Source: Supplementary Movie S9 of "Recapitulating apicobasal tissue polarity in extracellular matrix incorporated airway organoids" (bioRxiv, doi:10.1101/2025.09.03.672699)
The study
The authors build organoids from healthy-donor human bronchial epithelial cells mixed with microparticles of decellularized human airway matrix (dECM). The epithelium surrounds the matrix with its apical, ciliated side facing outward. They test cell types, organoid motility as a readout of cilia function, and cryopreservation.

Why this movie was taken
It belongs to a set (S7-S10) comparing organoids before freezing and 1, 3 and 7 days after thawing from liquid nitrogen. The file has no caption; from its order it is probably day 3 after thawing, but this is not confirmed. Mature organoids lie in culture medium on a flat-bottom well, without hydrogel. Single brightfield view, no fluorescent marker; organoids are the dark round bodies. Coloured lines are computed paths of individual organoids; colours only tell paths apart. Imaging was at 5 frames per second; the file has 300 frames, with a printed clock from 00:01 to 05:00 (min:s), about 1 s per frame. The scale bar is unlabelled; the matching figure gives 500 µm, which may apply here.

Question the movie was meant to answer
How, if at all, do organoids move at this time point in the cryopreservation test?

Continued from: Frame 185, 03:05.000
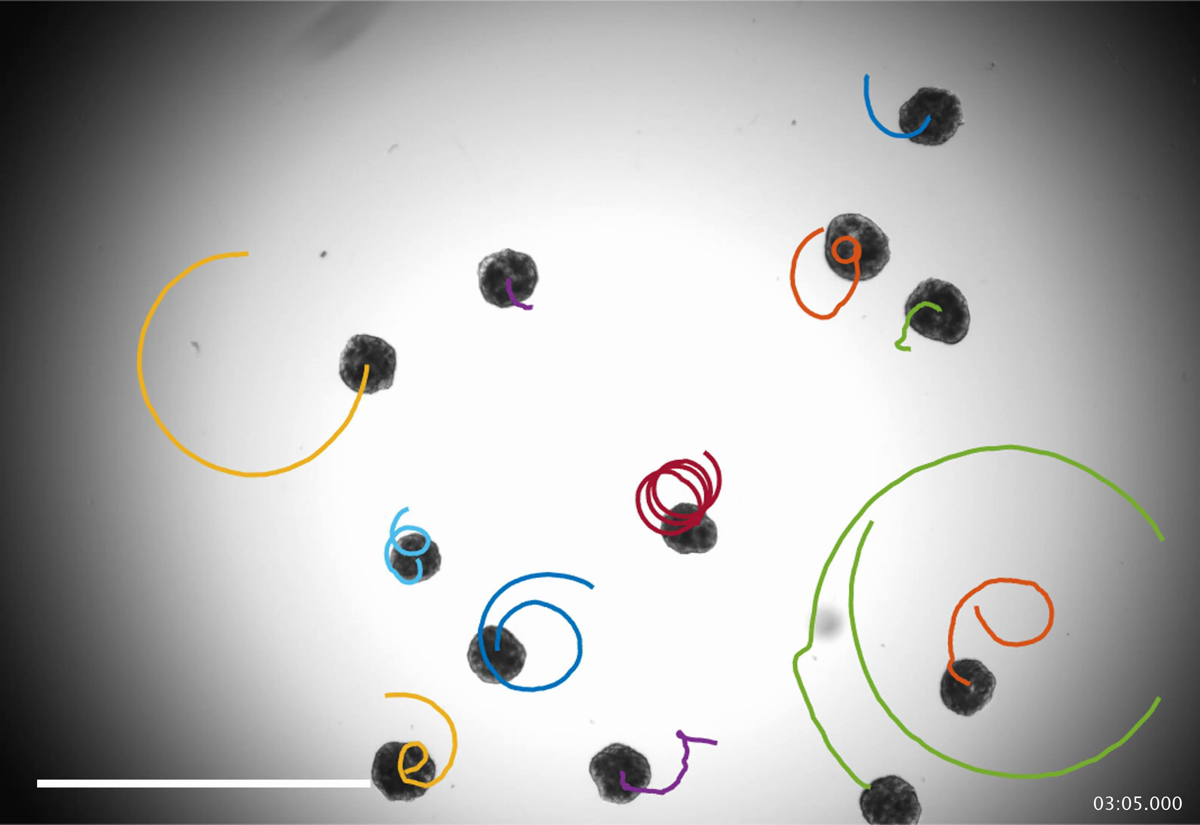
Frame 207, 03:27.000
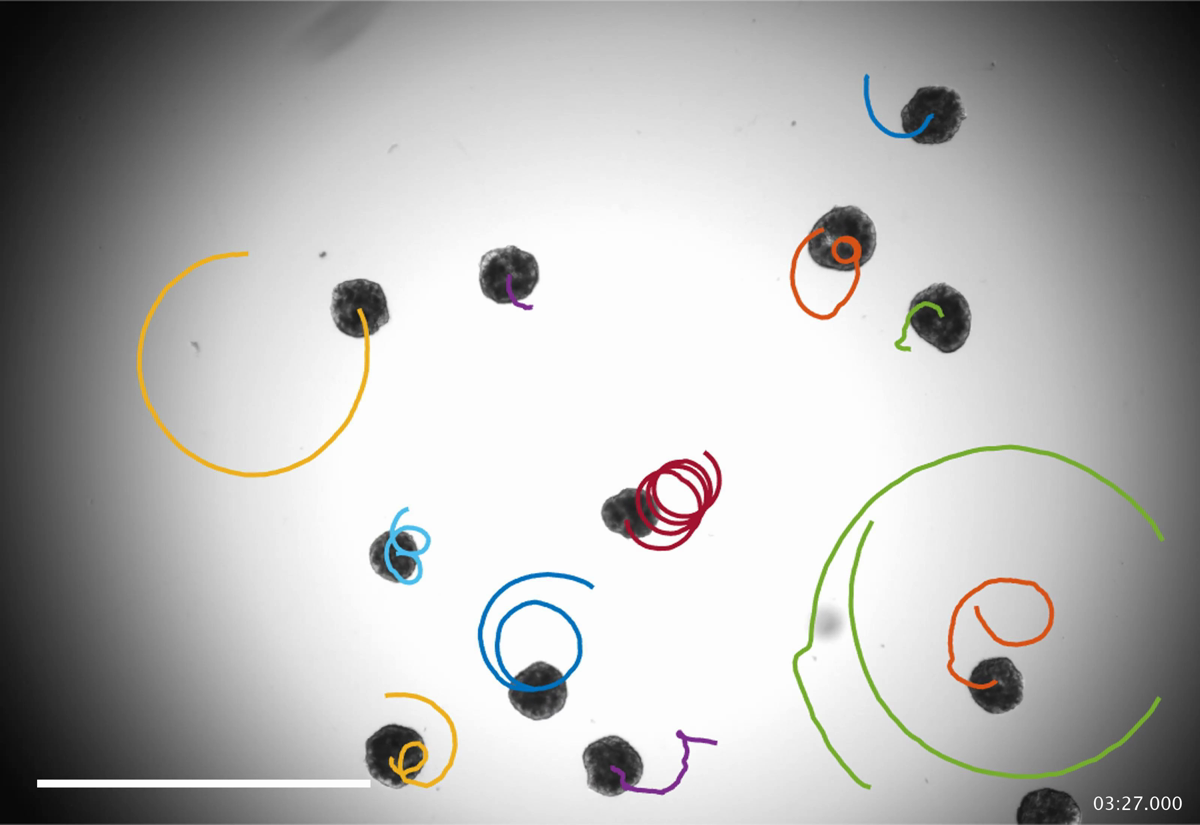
Ciliary torque and thrust keep most organoids circling, but the loops shift differently, so a uniform drift now looks less likely. The bilobed organoid's fourth lap is displaced a further 20–25 µm (if the bar is 500 µm), yet it holds about 5 µm/s while its small lobe swings roughly 150° clockwise. The rounder organoid's second lap is also displaced, but the counterclockwise swimmer beside the smallest organoid rejoins the lower part of its own earlier loop at nearly 4 µm/s. A uniform current should have offset that loop too. Local flow, or slow changes in each organoid's tilt or beating, fits better.

The rounder organoid slows to about 2 µm/s and the notched one to below 1 µm/s. The outermost organoid stops travelling and turning together, after rotating roughly 170° counterclockwise over its run. The free particle nearest to it had come to rest about half a minute earlier, so fading flow is a poor explanation; with no visible damage, renewed contact with the well fits best, though rebalanced or lost thrust is possible. The fastest still covers about 11 µm/s along the field edge, which argues against a culture-wide loss of ciliary energy.

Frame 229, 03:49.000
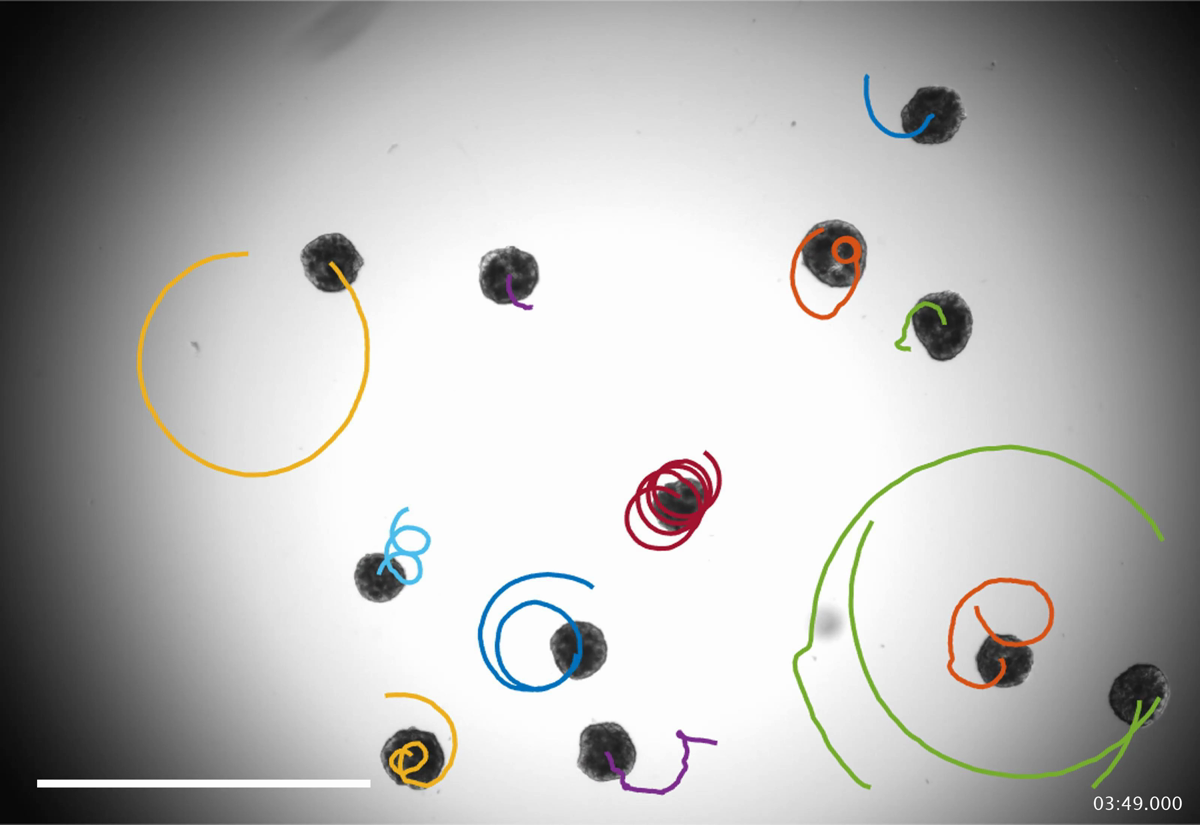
Stable ciliary thrust and torque bring the best swimmers back onto their old courses. The counterclockwise swimmer beside the smallest organoid closely retraces its earlier loop at about 4 µm/s (if the bar is 500 µm), further weakening the idea of one uniform drift. The fastest crosses its earlier track at about 10–11 µm/s, so nearly four minutes of beating brings no clear fatigue. The bilobed organoid averages 4–5 µm/s clockwise, although its lobe becomes hard to follow beneath the tracks.

The rounder organoid near the fastest one slows to just under 2 µm/s and turns more tightly than on its first lap, as if thrust had fallen relative to torque. Tilt, drag or uneven weakening of its cilia could all do this.

The upper-left swimmer covers a small speck and keeps nearly 4 µm/s for several seconds, then halts almost completely at 03:48–03:49 with the speck still hidden by its body. Drag on trapped debris would explain so sharp a stop, but a pause in beating cannot yet be ruled out. The outermost organoid has stopped completely and the central one stays put, so their ciliary activity remains unresolved.

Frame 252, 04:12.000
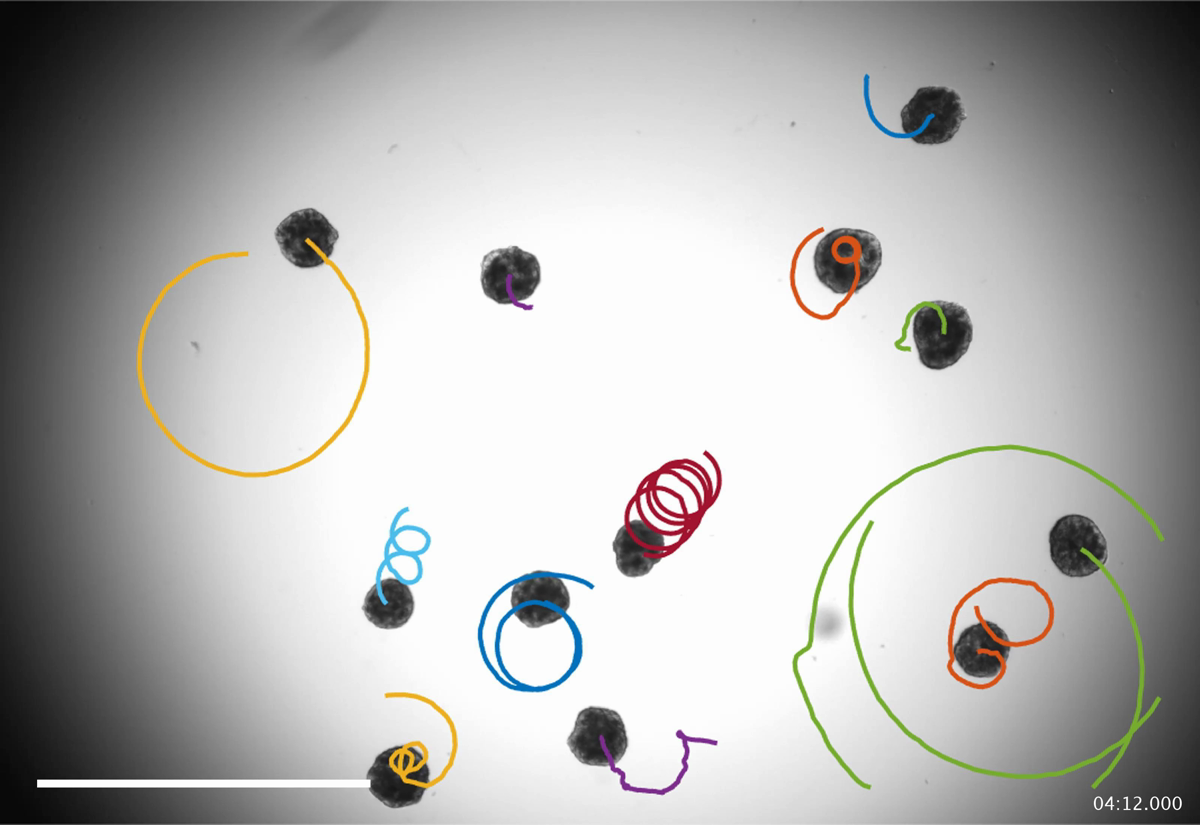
Ciliary thrust persists, but individual organoids can stall and recover within seconds. The wide-circling counterclockwise swimmer at upper left barely moves or turns for about 8 s while its body covers the speck, then leaves at roughly 3–4 µm/s (if the bar is 500 µm). Its beating could have paused, but the overlap makes temporary drag or tilt at least as likely. No culture-wide energy failure explains it, because the fastest organoid still covers about 11 µm/s.

The rounder organoid, at about 1.6 µm/s, is bending round a loop only about two-thirds as wide as its first, supporting a fall in thrust relative to torque. The swimmer beside the smallest organoid again retraces its earlier loop at 4–5 µm/s, while the bilobed one circles clockwise at a similar speed, its small lobe visible again and its lap shifted outward. The flattened organoid continues its slow clockwise arc, its body turning as it creeps. The central and outermost organoids stay put, so they give no evidence of beating here.

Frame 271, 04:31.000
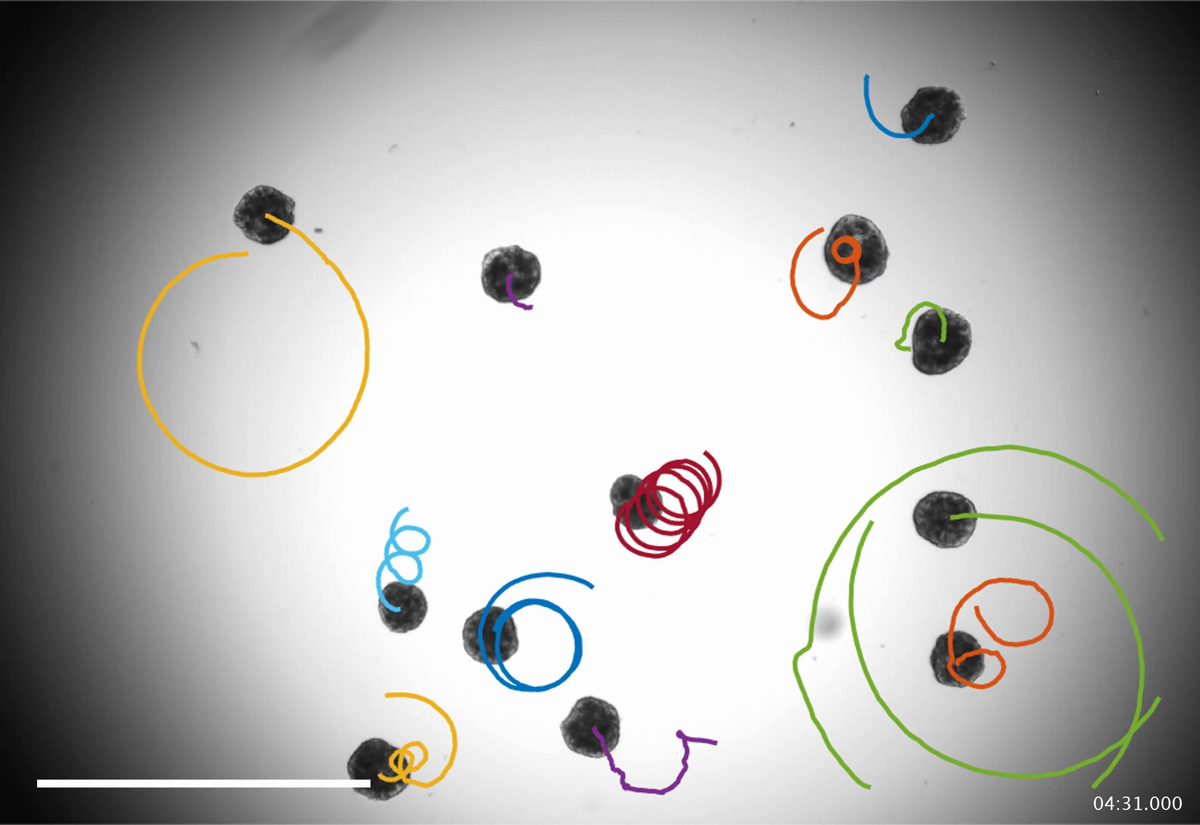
Cilia on the upper-left swimmer kept working through its stall: it now holds roughly 4 µm/s (if the bar is 500 µm) for 19 s. As it leaves, the dark speck emerges from beneath or above it about 35 µm from where it had lain, shifted along the organoid's direction of travel, and stays fixed in its wake. The organoid therefore probably caught and dragged the speck, which favours temporary drag over a pause in beating as the cause of the stall. Its new path runs about 60–70 µm outside its first lap, as a lasting shift in heading would produce.

The other clockwise swimmer swings onto a wider arc outside its tight loops at nearly 2 µm/s, so its forward thrust recovers relative to torque. That argues against permanently weakened cilia and fits a reversible tilt or release from drag.

The fastest still covers about 11 µm/s. The bilobed organoid keeps about 5 µm/s, its small lobe swinging another 100–130° clockwise, and the swimmer beside the smallest organoid retraces its loop at a similar speed. The central and outermost organoids stay put, still uninformative about their cilia.

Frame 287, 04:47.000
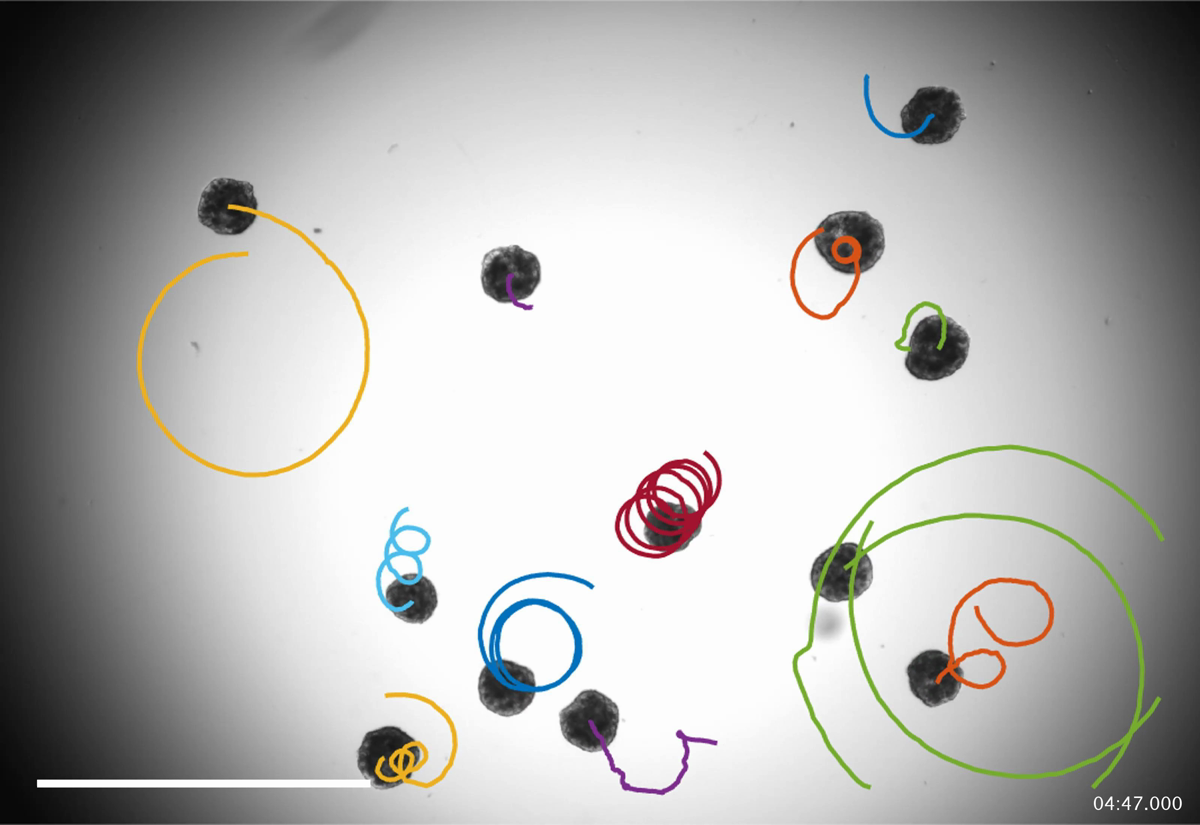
Cilia on the fastest organoid complete a second counterclockwise lap in about 140–145 s, matching the first despite the mid-lap sidestep. It crosses its first track near the start at about 11 µm/s (if the bar is 500 µm), so neither that disturbance nor nearly five minutes of beating has measurably cut its thrust or turning.

The rounder organoid leaves its tight loop at 2.5–3 µm/s, close to its original speed, so its earlier slowing was reversible and lasting loss of ciliary function is unlikely. The other clockwise swimmer instead curls tightly again at about 1.5 µm/s. Its recovery of forward thrust, noted last time, was therefore brief, as fluctuating tilt or drag would allow.

The swimmer beside the smallest organoid retraces its loop at about 5 µm/s, narrowing its gap to the nearly stalled notched organoid to roughly 45 µm without visibly deflecting. The bilobed organoid's small lobe swings roughly another 100° clockwise at 4–5 µm/s. The central and outermost organoids stay put.

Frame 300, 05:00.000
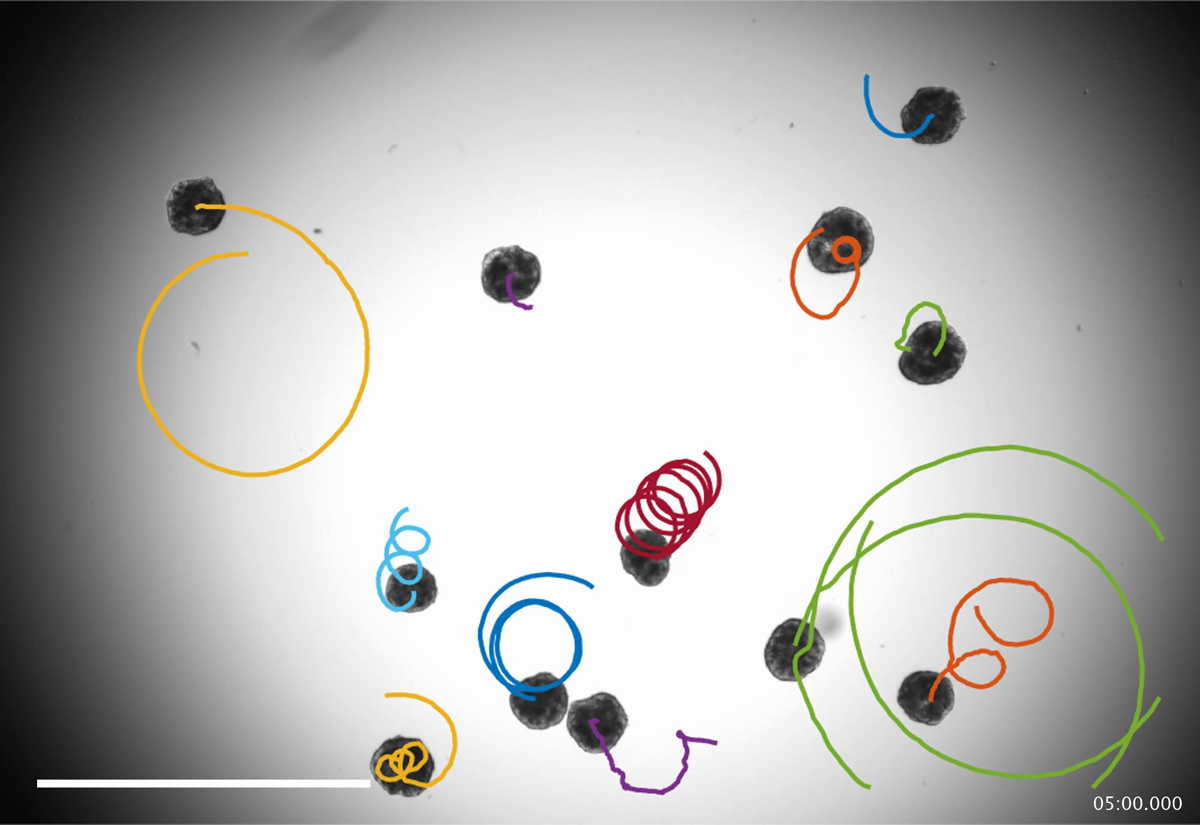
Ciliary propulsion persists to the final frame, even where a path is disturbed. The fastest organoid's heading kinks at 04:50–04:52 and its speed dips from about 11 to 8 µm/s (if the bar is 500 µm), then recovers within seconds. No obstacle is visible at that point: the blurred spot it overlaps is probably a mark outside the sample, and the organoid swam over the same spot early on without deviating. Hidden debris, a brief tilt, local flow or an uneven stroke remain possible.

The swimmer beside the smallest organoid leaves its retraced loop by about 15 µm outward and slows from about 5 to 2 µm/s as it nearly touches the notched organoid. Ciliary flow or drag in the narrowing gap could brake it; the notched one shifts only about 10 µm.

The bilobed organoid's small lobe continues clockwise. A free particle drifts at over 3 µm/s, so the slowest movers remain ambiguous. Overall, eight of twelve organoids show convincing, self-steered swimming. The flattened one joins them weakly, having turned about 310° clockwise along a slow arc. This probably reflects functional cilia three days after thawing, but judging recovery requires the pre-freeze movie.

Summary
Each organoid is an airway epithelium with its apical side toward the medium, so ciliary force that would move mucus in an airway can propel the tissue itself. Eight of twelve swam from the first seconds (00:01–00:48), and all eight were still travelling at 05:00. Uneven cilia coverage or beat direction probably supplied thrust and torque together, which explains the circular paths. The bilobed organoid made roughly one clockwise lap a minute, five in all. The fastest held about 11 µm/s (if the bar is 500 µm) for two counterclockwise laps of about 140 s, so its beating did not tire.

Its path kinked at 02:38–02:42 and 04:50–04:52. The blurred spot nearby lies at the same place in the companion movies, so it is probably a mark outside the sample and not an obstacle; the cause is open. Other organoids slowed or stalled and often recovered. The upper-left swimmer stalled for about 8 s (03:48–03:56) while covering a speck that reappeared 35 µm along its course, so it probably dragged debris. The large one slowed sharply at about 01:10 and then traced tight loops, one about every 95 s, at 1 µm/s to the end.

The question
The movie answers partly. Organoids at this time point (probably day 3) move actively: most swim in curved, self-steered paths, in different directions and at about 1–11 µm/s. The tracks at 00:48, 02:09 and 03:27 show this best, and 05:00 shows that it persists. Four, the notched, flattened, central and outermost organoids, travel weakly or intermittently, and local flow could contribute. Yet they also turn slowly: the flattened one about 310° and the notched one about 230° clockwise, the central one about 95° clockwise, and the outermost about 170° counterclockwise before it stopped, so weak ciliary torque is likely in some of them. Cilia are not resolved, so beating is inferred. Speeds assume the bar length and printed clock; if the 300 frames are consecutive at 5 per second, real speeds would be five times higher.

The companion movies hint at a dip and recovery. Mean speeds are about 5.0, 2.5, 2.7 and 4.8 µm/s in S7, S8, this movie and S10, on the same assumptions. If these are pre-freeze and days 1, 3 and 7, motility is about half its original level here and restored later. The order is not confirmed, each movie holds only about 8–12 organoids, and they cannot be matched between movies.

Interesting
First, each swimmer keeps its own turning sense, and the one beside the smallest organoid retraces its loop (03:49–04:47). This could mean a stable, individual map of cilia position and polarity. I am fairly confident of the persistence, less so of the cause. Staining cilia and basal bodies in tracked organoids would test it. Six of eight swimmers turn counterclockwise, too few to claim handedness.

Second, some lose forward travel while still turning, and the rounder one recovers (03:49–04:47). The large one never recovers its speed but rotates throughout. Tilt fits better than failing beating, with moderate confidence. Side-view or three-dimensional tracking with high-speed cilia imaging would separate them.

Third, close encounters did not produce lasting attachment in the one completed case: the large organoid touched its flattened neighbour for about 10 s and slid past (00:38–01:03). Another swimmer slowed from 5 to 2 µm/s beside the notched organoid at 05:00. Ciliary flow might keep epithelia apart or brake them; confidence is low. Tracer beads, and pairs with cilia inhibited, could test this.

